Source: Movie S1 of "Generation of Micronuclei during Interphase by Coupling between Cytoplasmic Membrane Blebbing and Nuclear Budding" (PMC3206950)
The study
The authors work with cultured human colorectal tumour cells, COLO 320DM, which are rounded and only weakly attached to the dish. These cells carry double minutes (DMs), small extrachromosomal pieces of chromatin bearing amplified genes. The authors ask how micronuclei, small bodies of chromatin separate from the main nucleus, can arise in cells that are not dividing, and whether the cell surface is involved.

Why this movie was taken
It is a live time-lapse of COLO 320DM-GFP cells before and after addition of fresh serum. Blue is Hoechst 33342 (DNA); green is LacR-GFP bound to LacO arrays on the DMs. Lamin is not labelled. Left panel: fluorescence; right panel: fluorescence merged with the bright-field (DIC) image. The printed clock (h:min:s) runs from 00:00:02.0 to 01:43:06.4; titles give the time relative to serum. Some parts step through focus (the last frame is labelled 'Z series position 9', 95 min after serum), so changes there may reflect focal depth, not time. Arrows were added by the authors. No scale is given.

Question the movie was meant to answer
Do the cell outline, the nuclear DNA and the DMs change after fresh serum is added, and if so, when and where relative to one another?

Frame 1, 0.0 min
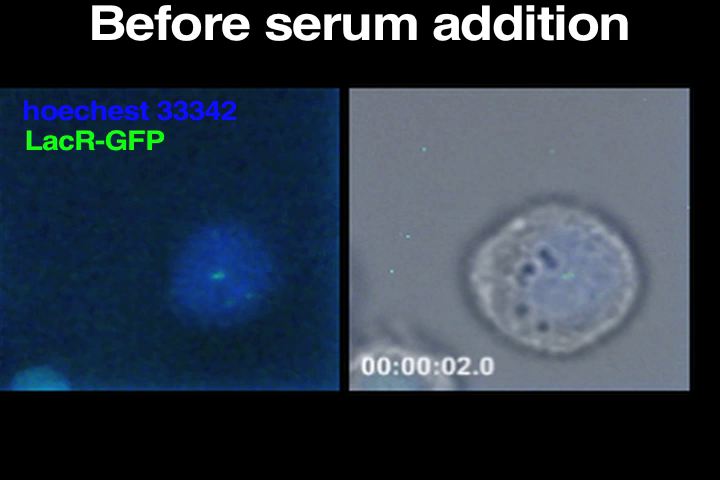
This COLO 320DM tumour cell is in interphase and at rest before the serum stimulus, its surface calm and its DNA in a single nucleus. Hoechst fills one rounded nucleus diffusely, with no condensed chromosomes, so the cell is not in mitosis. The nucleus sits to one side, leaving a wider crescent of cytoplasm that holds several dark bodies, probably vacuoles or lipid droplets. The weakly adherent cell is almost round, with no obvious blebs, as expected if cortical actomyosin tension is balanced around it and the membrane stays attached to the cortex.

The double minutes carry amplified genes but lack centromeres. In other work they hitchhike on chromosomes at mitosis, and those left behind can form micronuclei. Here LacR-GFP marks LacO arrays on them as a short, bright focus well inside the nucleus, with fainter signal nearer its edge; one focus may hold many DMs. No separate DNA body is evident in this focal plane, though lamin is unlabelled, so the envelope itself cannot be judged.

Serum contains lipids and growth factors that can activate Rho-driven contractility in many cells. The experiment tests whether such a surface response is accompanied by deformation of the nucleus or displacement of DMs without division.

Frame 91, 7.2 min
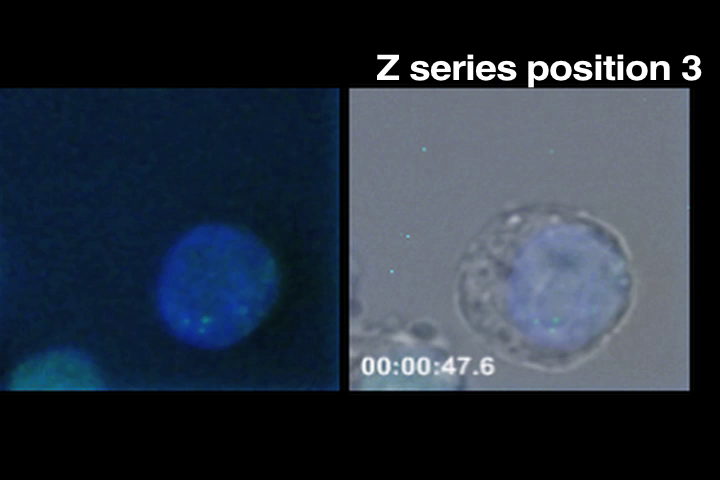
The cell is still unstimulated, and this focal step shows more of its resting organisation rather than a response: only about 46 seconds pass on the printed clock. At this level the nucleus has a broader, sharply bounded, smooth profile, probably because the plane now lies nearer its equator. It nearly reaches the plasma membrane on one side, while granular, vesicle-rich cytoplasm fills the other. The DNA remains one body, with no bud or separate fragment in this plane.

LacR-GFP now marks several small foci, clustered toward one side of the nucleus with weaker ones near its margin, so the DMs occupy multiple sites at different depths. The earlier focus looked well inside the nucleus only in projection; it could lie close to the envelope above or below. DMs near the periphery could be readily caught in a nuclear protrusion, but that is a guess.

This cell's outline still lacks large blebs, giving a baseline for serum. A second LacR-GFP-positive cell, at the field corner, already carries a few small rounded lobes on its visible margin. Some blebbing therefore occurs in these cells without fresh serum, and only a change within the same cell can count as a response.

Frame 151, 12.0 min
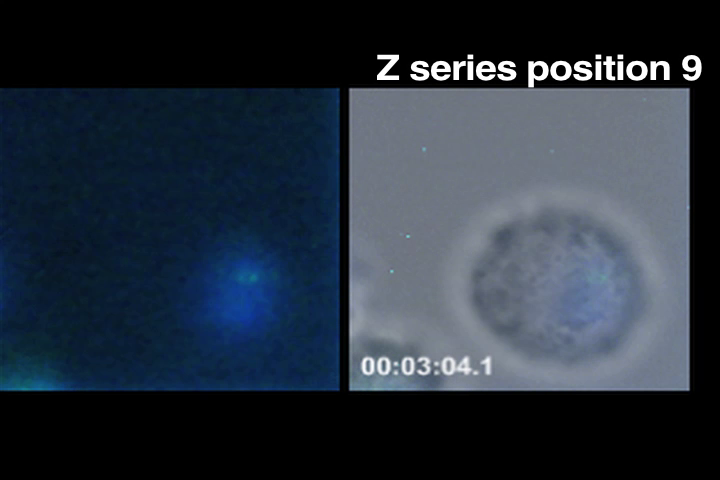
The cell is probably still unstimulated. The shrinking, blurring Hoechst profile is best explained by the focal plane leaving the widest part of the nucleus for its cap: about 2 min 16 s pass on the clock while focus steps from position 3 to 9. The DNA does not condense or split, and no separate DNA body appears at the levels seen.

Through this depth, LacR-GFP marks DMs in scattered foci and, near mid-nucleus, a short string, then a close pair near the cap. DMs are therefore distributed through the nucleus, some probably near its envelope. Different foci at each level cannot be read as DM movement.

The cell margin is less uniformly calm than I described earlier: at intermediate levels it becomes angular, with a shallow dent beside the nucleus, then looks rounder at position 9. This could be cell shape at different heights or mild cortical contraction during the scan. A serum effect has to exceed this baseline.

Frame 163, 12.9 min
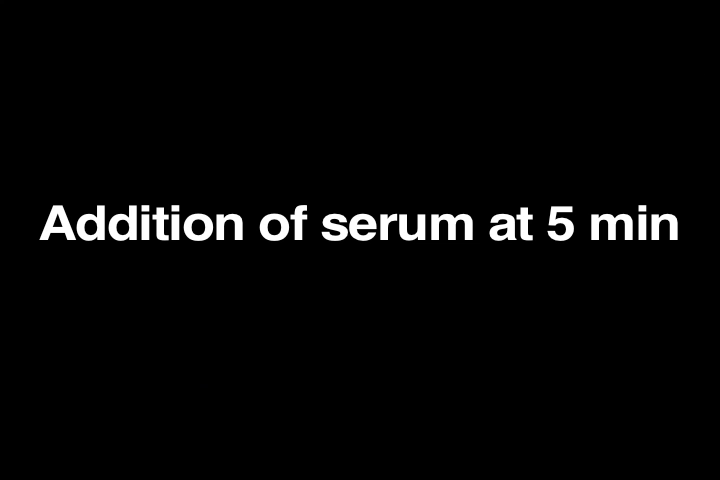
Fresh serum now reaches the cell, but no response can be read yet, because the movie gives only a title placing the addition at 5 min and the cell is out of view. The last view, at 3 min 4 s on the clock, therefore came about two minutes before serum if the title uses the same clock. This makes the earlier "probably unstimulated" firmer: the slightly angular margin and shallow dent belong to the cell's baseline or its shape at different depths, not to serum.

In other cells, serum lipids such as lysophosphatidic acid act through G-protein-coupled receptors to activate RhoA and myosin II within minutes. If that happens here, cortical tension and internal pressure would probably rise, and the membrane could bulge where the cortex is weak. Whether such forces would reach the nucleus and its DMs remains a guess.

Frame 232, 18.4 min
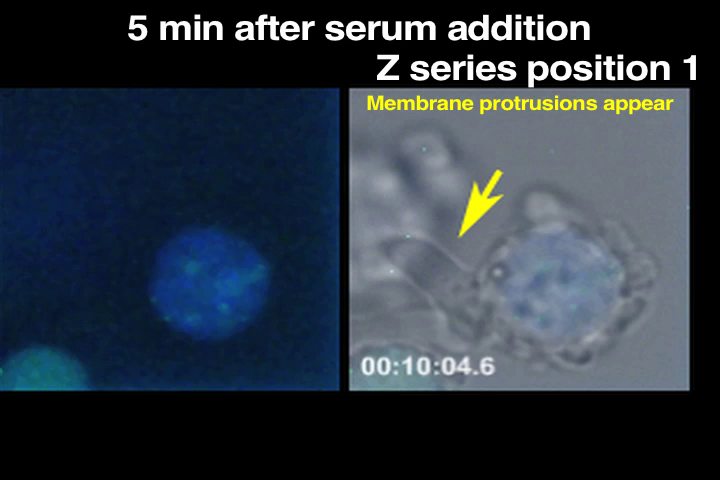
Within about five minutes of serum, the cell surface has become active while the nucleus still holds together. The clock reads 10 min 5 s, which confirms that serum went in at 5 min on this clock. The once nearly smooth margin is now irregular and lobed around much of the cell at this low level. A rounded, Hoechst-free bulge beside the nucleus resembles a bleb, which forms when pressure pushes membrane off a weakened cortex. Another cell line blebs within about two minutes of a hormone, through RhoA and ROCK (PMC5454083), so the speed fits such a pathway here. The arrowed protrusion is thin-edged and broad, more like an actin-driven sheet. It could belong to either cell, because a neighbour, absent from this part of the field before serum, now lies close by; adding medium probably moved such weakly attached cells. Neither actin nor myosin is labelled.

The nucleus now lies nearly central and is sharp at position 1, where it was hazy before serum, so the first cell may have rolled or settled as well. Protrusions this large still exceed its baseline at every depth.

The DNA remains one rounded body, and LacR-GFP marks DMs as several foci within it, some near its edge. In this plane, the surface response precedes any clear nuclear deformation or DM exit.

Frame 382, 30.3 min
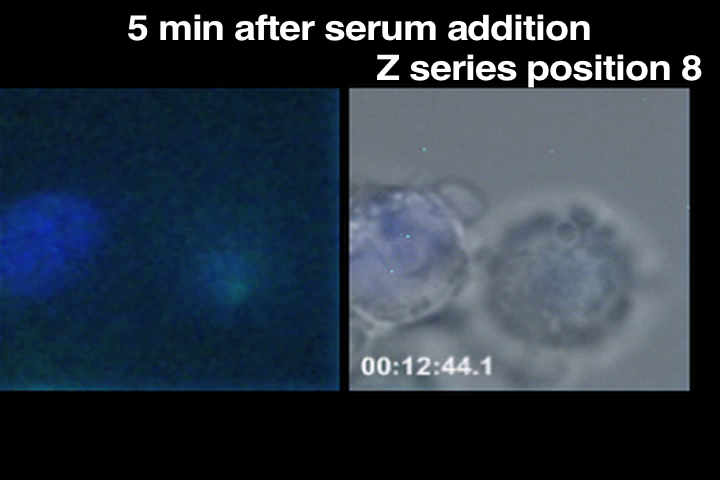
The serum-stimulated cell has become more compact while pushing out membrane, and its nuclear DNA stays inside. Focus rises through it over about 2 min 40 s, so time and depth are mixed, but at positions 4 to 6 the body of the cell has a profile about a quarter smaller in area than before serum, whereas the nucleus keeps its size and now fills most of it. Cortical contraction that squeezes cytoplasm into protrusions would do this; so would a roll that turned the cytoplasm above the nucleus, since Hoechst fades while the cell body is still in view.

The bulge beside the nucleus recurs, elongated at position 3 and as a cluster of small clear lobes at position 5. This fits blebs being inflated and retracted by myosin-driven pressure, though one cluster cut at different heights would look similar. A long, thin-walled protrusion also appears near the contact between cells at position 5, and the neighbour carries a clear bleb at position 8, so the activity is probably shared.

These protrusions contain no detectable Hoechst. The nucleus stays a single rounded body, and LacR-GFP marks DMs in a side cluster at mid-levels, then near its fading cap. The specks over the neighbour's nucleus are fixed image spots, not DMs. At mid-levels most of the cell is round, so large protrusions are localised.

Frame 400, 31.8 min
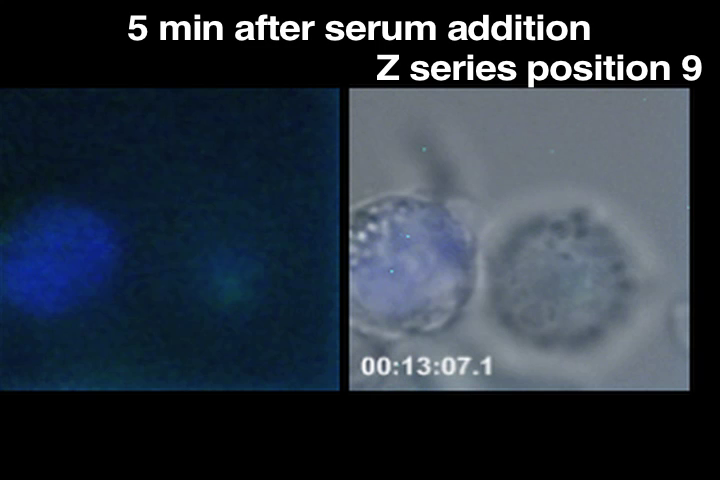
The serum-stimulated neighbour appears to remodel its surface quickly: over 23 seconds and one focal step, its clear bleb gives way to a faint contour, and a long, blurred projection appears beside that site. Blebs in other cells can shrink within tens of seconds to a few minutes as actin and myosin rebuild a cortex under the membrane, so partial retraction is plausible. The projection could be a new protrusion or one lying mostly at another depth; this single step cannot decide.

The neighbour's Hoechst-stained nucleus shows a broader profile and sits slightly closer to the first cell, but the cell outline shifts with it. Small whole-cell movement or rolling, plus the new plane, explains this better than a nuclear bulge. No Hoechst is detected in the projection.

In the first cell, Hoechst and LacR-GFP fade to a haze as focus leaves the nucleus, so this level cannot reveal DM movement. About eight minutes after serum, surface activity still precedes any visible DNA exit.

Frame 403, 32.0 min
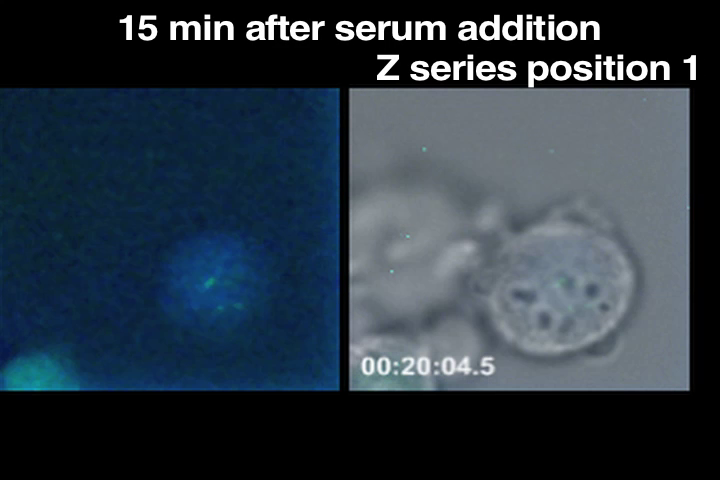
Fifteen minutes after serum the first cell is still protruding, now at several sites around its base. The clock has jumped about seven minutes and focus has dropped from position 9 to position 1, so change cannot be followed continuously. Thin, angular membrane flaps stand off opposite sides of an otherwise round body, and small granular projections face the neighbour. Such sheet-like flaps suggest actin-driven ruffles or collapsed blebs more than freshly inflated, round blebs, though actin is unlabelled. The response therefore appears sustained rather than a brief burst.

The nucleus keeps a single, diffuse Hoechst profile, and LacR-GFP marks DMs as a short rod and a row of smaller foci nearer its edge. None lies in a protrusion at this level.

The neighbour's Hoechst signal is missing because its nucleus probably lies above this plane; its body is badly blurred. The LacR-GFP-positive cell at the field corner, present since before serum, is in view at this low level and so sits nearer the dish.

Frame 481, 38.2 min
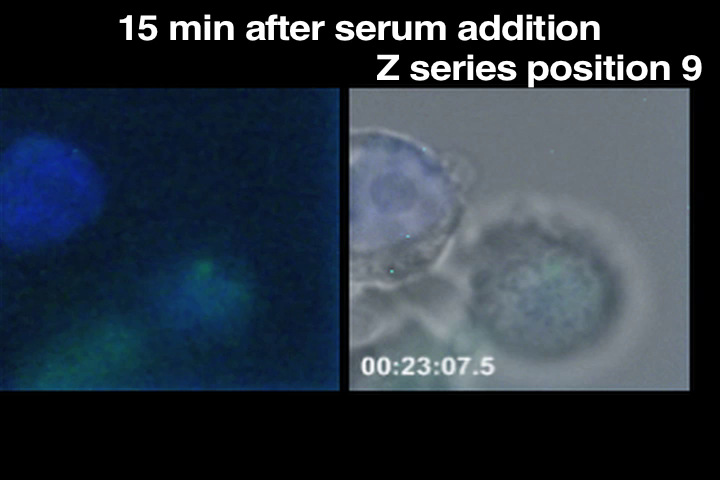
About 18 minutes after serum, the tumour cells are still protruding, but their nuclei hold together. Focus climbs from position 1 to 9 over three minutes, so this is mostly a depth scan. At mid-levels the first cell's profile is broad again, within a tenth of its size before serum, so its earlier compactness was temporary. It carries angular folds around its lower levels, then a row of small lobes on its upper flank and toward the neighbour, while the rest stays round. Such grouped projections fit local blebbing or ruffling, with actomyosin probably still active there.

Its nucleus remains one smooth, rounded Hoechst body. LacR-GFP marks DMs at many levels, several near the nuclear edge, including a side cluster at mid-depth. Those DMs are well placed to enter a nuclear bud, but none is seen leaving.

The neighbour's nucleus comes into view at position 9, supporting the idea that this cell sits higher. It is smooth, with a probable nucleolus, but LacR-GFP is almost absent from it, so its DMs could not be seen even if present. Its small clear blebs contain no detectable Hoechst. The corner cell's strong, diffuse LacR-GFP may be mostly unbound protein filling the nucleus. That nucleus, a smooth dome in earlier scans, is angular or pointed at positions 4 and 5, so it has been deformed or turned.

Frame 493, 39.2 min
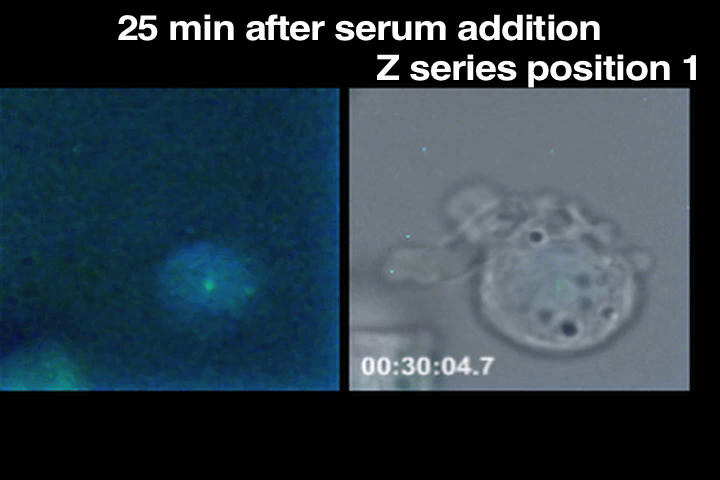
By 25 minutes after serum, the first cell has concentrated its surface activity on one flank. The clock has jumped about seven minutes, but focus is back at position 1, so the 15-minute view at that level is a fair comparison if the cell kept its height. Where thin flaps stood off opposite sides, one flank now carries crowded lobes and folds, a large rounded bleb and a long, blunt extension, while the opposite margin stays smooth apart from a small bleb at the side. Probably the cortex is locally weak there, letting myosin-driven pressure inflate membrane repeatedly.

The neighbour is no longer beside the first cell; a blurred body near the field corner may be where it has shifted, which loose attachment would allow. The long extension points past its former place and may be a stretched contact, though this is a guess.

Hoechst still fills a single rounded nucleus, with none detected in the protrusions. LacR-GFP marks DMs as one bright central focus and fainter ones near the nuclear edge, so no DM exit is visible here.

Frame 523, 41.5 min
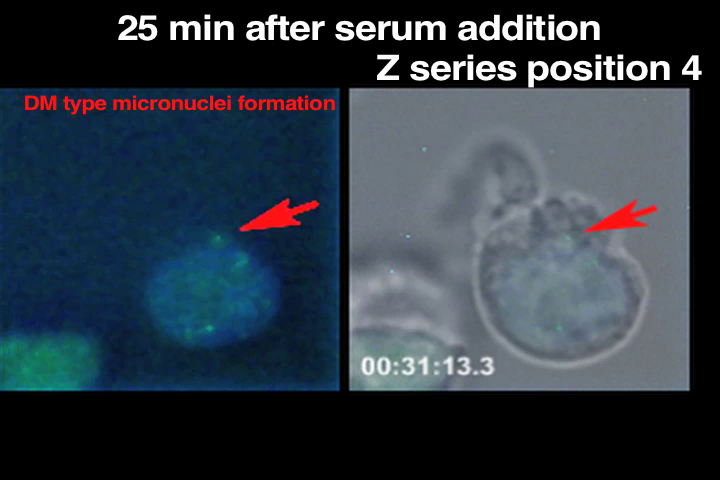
About 26 minutes after serum, the first cell shows the first sign of DNA leaving the main nuclear outline. LacR-GFP marks a DM focus just beyond the rounded Hoechst body, within or beside faint Hoechst haze; a second focus lies at the adjacent nuclear edge. The nucleus already has a hazy shoulder here at position 3, so this may be a bud still connected to it. The authors label it DM-type micronucleus formation, but separation and an envelope cannot be judged, and focus rose from position 1 to 4 in 69 seconds, so the exit itself was not watched.

The focus lies beneath the crowded blebs, while chromatin stays diffuse, as in interphase. Surface forces could be transmitted to a weak patch of lamina, but this is a guess.

The long extension appears to swing toward the blebbing flank and bend, though depth contributes. Its apparently free end weakens my idea of a stretched contact.

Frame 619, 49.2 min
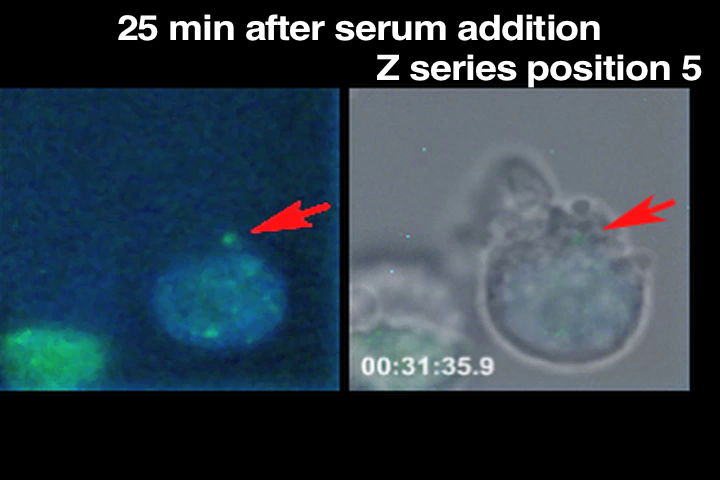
The DM-bearing body now stands clear of the main nucleus at this level, strengthening the case for a bud or micronucleus forming without mitosis. About 23 seconds and one focal step after the previous view, LacR-GFP marks a brighter, rounder focus with a Hoechst-poor gap between it and the nuclear edge. Its presence at two neighbouring levels argues against a chance bright spot. The gap opens mainly because the nuclear profile is lower and smoother here, so a tapering section is as likely as active separation. A thin chromatin bridge could persist above or below this plane, and Hoechst around the focus is too faint to show how much DNA has left.

The surface above remains unstable: a small round bleb tops the crowded flank, another cluster appears at the side, and the long extension looks more folded, with clear lobes at its base. DM body and blebs share one side of the cell, consistent with mechanical coupling but not proof of it. Other DMs stay inside the nucleus.

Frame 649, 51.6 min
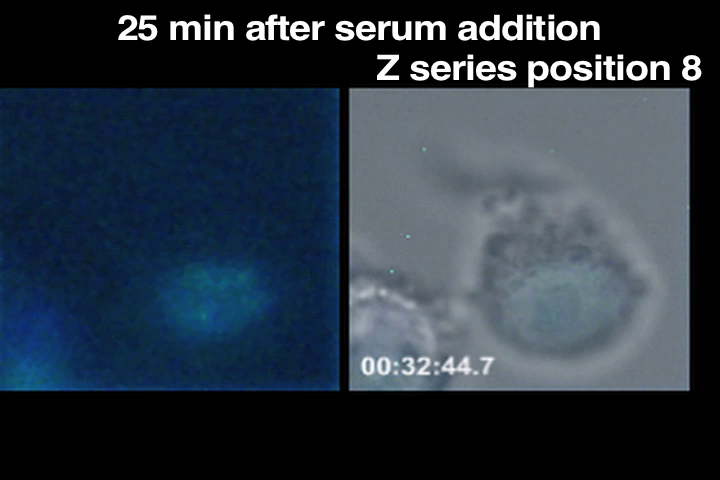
The DM-bearing body probably remains close to, and perhaps joined to, the main nucleus. One step above the view with the clear gap, the nuclear Hoechst profile rises into a blunt shoulder that tapers toward the body, and LacR-GFP haze caps its tip. This supports a bud or chromatin bridge lying above the gap, though blur from the body below could fill in the same space. Higher still, the shoulder flattens and the body disappears, as expected when focus climbs from position 5 to 8 in 69 seconds; this is not retraction. Other DMs stay scattered inside the nucleus, several along the budding side.

The nucleus itself has changed shape: at positions 6 and 7 it is oval, about 1.35 to 1.5 times longer than wide, where ten minutes earlier it was about 1.2 at the same levels, and its narrow dimension points at the blebbing flank. Pressure from that side or a turn of the nucleus could explain this.

The overlying cortex carries many small round blebs at positions 6 and 7, so the blebbing flank is tall and covers the bud site. The long extension leans outward and blurs, through bending or depth.

At position 8 a Hoechst-stained nucleus with little LacR-GFP emerges above the corner cell. It is probably the neighbour, shifted aside.

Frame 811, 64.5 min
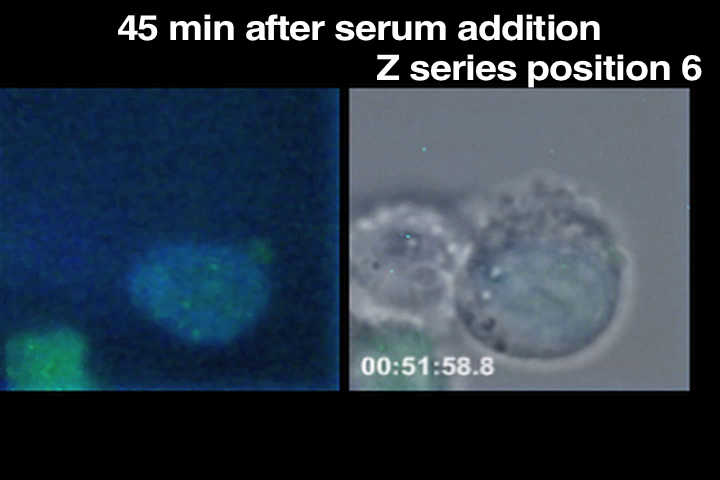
The DM-bearing body persists outside the main nuclear profile for about 20 minutes, so it is a lasting structure rather than a brief nuclear bulge. LacR-GFP marks it across a Hoechst-poor gap at 35 minutes after serum, then close to a corner of the nucleus at 45 minutes; at position 6 it is a wider haze touching the nuclear edge. It has travelled about 45° round the nuclear edge since 25 minutes while the bleb cap kept its side, so turning of the whole cell does not explain its movement alone. Full separation is unproven. Its Hoechst signal is very faint, suggesting that little DNA has left, while many DMs remain inside the diffuse, interphase nucleus.

That nucleus is now clearly flattened beneath the blebs, about 1.5 times longer than wide at 45 minutes against 1.1 before serum, as if crowded cytoplasm pressed on it. The long extension, still present at 35 minutes, has gone by 45; a short, blunt process low between the two cells could be its remnant or the neighbour's. The cell keeps a cap of small blebs and abuts the neighbour.

At 35 minutes the corner cell's nucleus carries a small round lobe, Hoechst- and LacR-GFP-positive and joined by a neck, a likely nuclear bud. Its profile is rounded again at 45 minutes, so this may have been brief or turned away.

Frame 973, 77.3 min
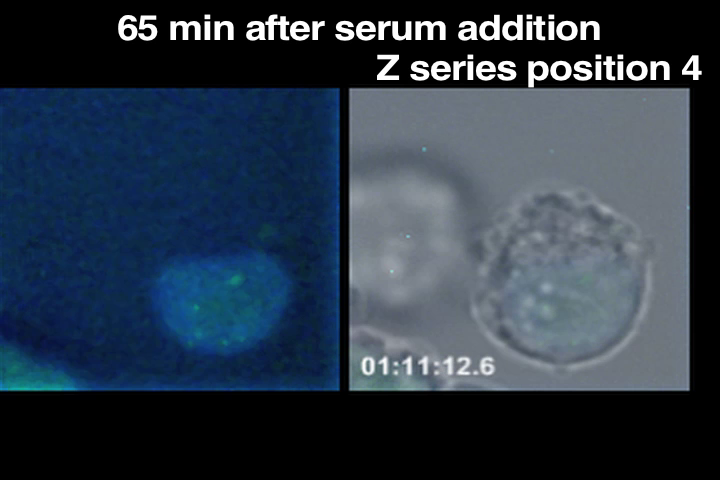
The DM-bearing body outlasts the main burst of surface protrusion: about 40 minutes after it was first seen, it still lies outside the nucleus, on the same side. LacR-GFP marks it as a small crescent just off the nuclear edge at 55 minutes after serum (position 5, arrowed), then as a faint spot across a Hoechst-poor gap at 65 minutes (position 4). Its failure to merge back supports a micronucleus or a stable bud, but the gap varies with depth and time, so a thin chromatin bridge remains possible. Its dimness probably reflects focus, since DM foci inside the nucleus stay bright.

The nucleus remains interphase-like and holds most DMs. At 55 minutes its side facing the bleb cap is flattened at low levels yet nearly round at position 5; by 65 minutes it is clearly flattened there, about 1.35 times longer than wide at position 4. Crowded cytoplasm may press on it to a varying degree.

The cortex is now polarised: small lobes persist as a cap, with minor side projections, while the opposite margin is smooth at the 65-minute levels seen. The cell itself has barely moved, by a few hundredths of its diameter, but the body's bearing on the nucleus has swung back by about 25° toward the cap, so nucleus and body have turned relative to each other or been tilted by a roll.

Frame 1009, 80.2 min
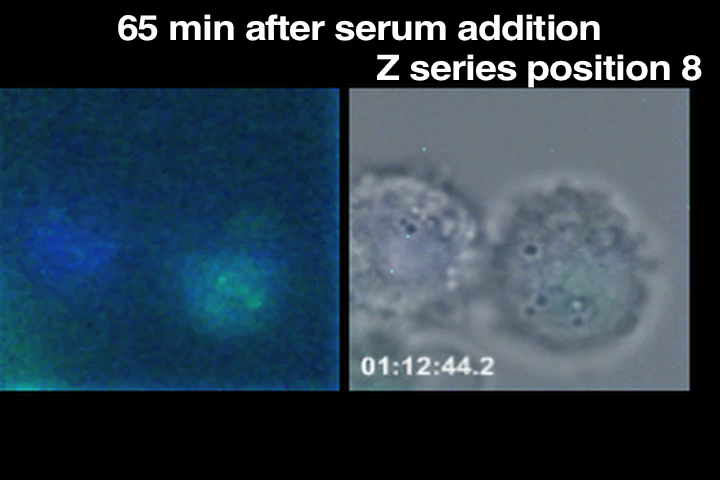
The DM-bearing body still lies outside the nucleus 65 minutes after serum, now mostly near the nucleus's upper levels. Over 92 seconds focus climbs from position 4 to 8: LacR-GFP marks the body faintly at 4, more clearly at 6 and 7, then only as haze at 8. This supports my view that its dimness reflected focus, although background brightness also varies between levels. Having been clearest at positions 4 and 5 when first seen, it may have been carried upward by rolling of the cell or nucleus. A Hoechst-poor gap separates it from the nucleus at 4 and 5, but at 7 it almost touches a nuclear corner, so a bridge there remains possible.

The nucleus is flat beneath the bleb-capped cytoplasm through position 6, consistent with local compression, and keeps most DMs.

The neighbour's nucleus appears at 7 and 8. It has hardly any LacR-GFP, so the absence of DM foci there says nothing about its DMs. Its blebbed upper surface nearly meets the first cell, so the wide gap between them at position 4 belongs to the lower plane.

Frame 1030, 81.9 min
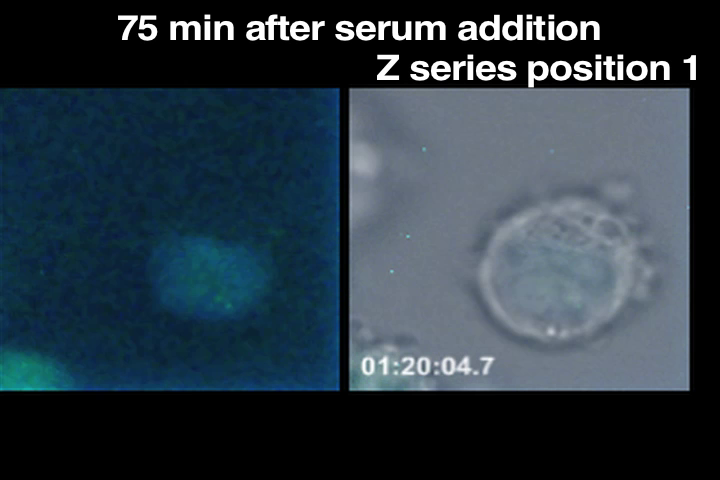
The stimulated cell still blebs 75 minutes after serum, but its lower surface is calmer than it was at 25 minutes. Back at position 1, after a seven-minute gap, the base is nearly round; where large lobes and a long extension stood, there are now fine folds and a few small blebs on the same flank. The cortex has probably re-formed over most of the base, with local weakness remaining.

The upper surface looked less settled at 65 minutes: at position 9, small lobes and dents ringed much of the cell, so at that height the blebbing forms more of a crown than a one-sided cap.

The nucleus remains one diffuse, interphase-like Hoechst oval, and LacR-GFP marks a few small DM foci near its edge, away from the bleb cap. The external DM body is not seen here, but it lay mostly at positions 6 and 7, so this level cannot show whether it persists, rejoined the nucleus or was lost.

